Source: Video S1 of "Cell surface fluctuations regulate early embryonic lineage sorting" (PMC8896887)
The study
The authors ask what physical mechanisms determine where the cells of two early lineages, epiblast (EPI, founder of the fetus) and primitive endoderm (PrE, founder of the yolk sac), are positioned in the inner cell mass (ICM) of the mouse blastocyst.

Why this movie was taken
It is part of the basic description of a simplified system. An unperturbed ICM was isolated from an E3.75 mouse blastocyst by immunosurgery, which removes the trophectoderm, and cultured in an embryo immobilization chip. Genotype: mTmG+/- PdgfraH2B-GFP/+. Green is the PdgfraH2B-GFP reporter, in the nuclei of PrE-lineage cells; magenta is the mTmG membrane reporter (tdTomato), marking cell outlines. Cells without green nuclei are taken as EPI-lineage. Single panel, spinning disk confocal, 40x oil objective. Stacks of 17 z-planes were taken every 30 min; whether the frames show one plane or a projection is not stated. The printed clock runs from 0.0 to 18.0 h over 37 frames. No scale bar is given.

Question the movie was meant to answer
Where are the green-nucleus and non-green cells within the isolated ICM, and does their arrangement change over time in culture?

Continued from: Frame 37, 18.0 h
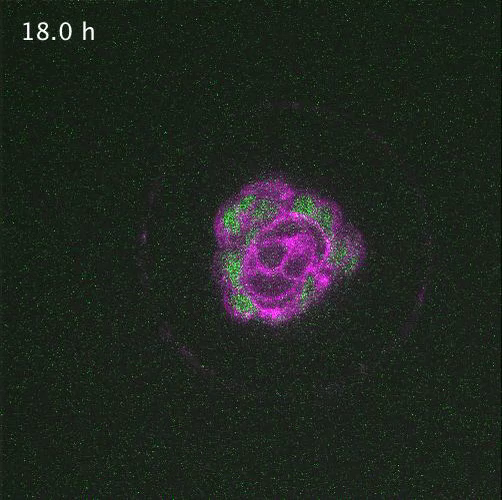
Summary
The isolated ICM first compacts, then keeps PrE-lineage cells outside a GFP-negative, presumably EPI, core without the trophectoderm. At 0.0 h it is lobed, with PdgfraH2B-GFP nuclei at the surface and deeper. Most rounding is over by 1.0–1.5 h, probably through larger adhesive contacts and less free surface. A core-and-shell pattern is suggested at 1.5 h and is largely in place by 4.0 h. Weak nuclei remain just inside the edge until about 10 h.

The order then persists while cell shapes fluctuate. The outline becomes rougher after 6.5 h as PrE-lineage cells dome outward, and from 10.5 h they pile up on one side. By 15.0–18.0 h they surround most of a smooth, oval core, yet remain domed and locally stratified. GFP signal in the section roughly doubles between start and end while membrane signal falls slightly. PrE maturation, more PrE cells or a changed section could each contribute. Sorting therefore precedes a mature epithelium. Differences in tension, adhesion, surface fluctuation, protrusion or polarity could each drive it; this movie does not separate them. In other work, PrE cells have lower tension than EPI cells at the ICM–fluid surface (PMC11906357).

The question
The movie answers this partly. In the first half hour about 36–43% of the clearly GFP-positive area lies deep in the section, slightly more than that zone's share of the section. This falls to about 3% at 4.0 h and stays at or below 6% until 10.0 h. It then rises to as much as 21% as PrE-lineage cells stack beside the core, but the core itself stays without a clear GFP-positive nucleus. Reporter-positive nuclei lie around about half the circumference at 0.0 h and nearly all of it at 18.0 h, although cover at the base is uncertain. So the arrangement changes from mixed to enclosed, mostly in the first 4 h, and is then maintained.

How individual cells got there is unresolved. The cluster turns, by up to about 17° in half an hour within the section, and early frames often change plane, so outward movement, reporter change and death cannot be separated without tracking full stacks. In isolated E3.5 ICMs tracked by others, outer cells also switched Pdgfra on in place, giving 35% of the final PrE (PMC5680175). This is also one ICM.

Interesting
1. PrE-lineage cells stack on one flank at 12.5 h, rounded outside and pressed to the core inside. They may be crowded, or not yet polarised enough to spread. I am fairly sure of the stacking, unsure of the cause. E-cadherin differences are a weak candidate for sorting itself, because lowering E-cadherin did not misplace the lineages (PMC6368326). Three-dimensional tracking with aPKC staining would test polarity.

2. Two compact, bright GFP bodies protrude from the surface at 7.0 h, and at least one such body recurs until 15.0 h. A PrE-lineage cell probably died; in isolated E3.5 ICMs 30% of initially Pdgfra-positive cells did, inside and at the surface (PMC5680175). I am moderately sure of death, not of its role. A live caspase reporter and caspase inhibition would test both.

3. The core boundary is smooth while outer cells bulge (12.5 and 18.0 h). Higher tension at the lineage interface or an early basement membrane could hold it; laminin already accumulates around PrE cells at E3.75 (PMC11906357). The smoothness is clear, the cause a guess. Laser ablation of the interface, laminin staining and laminin-deficient ICMs would distinguish them.

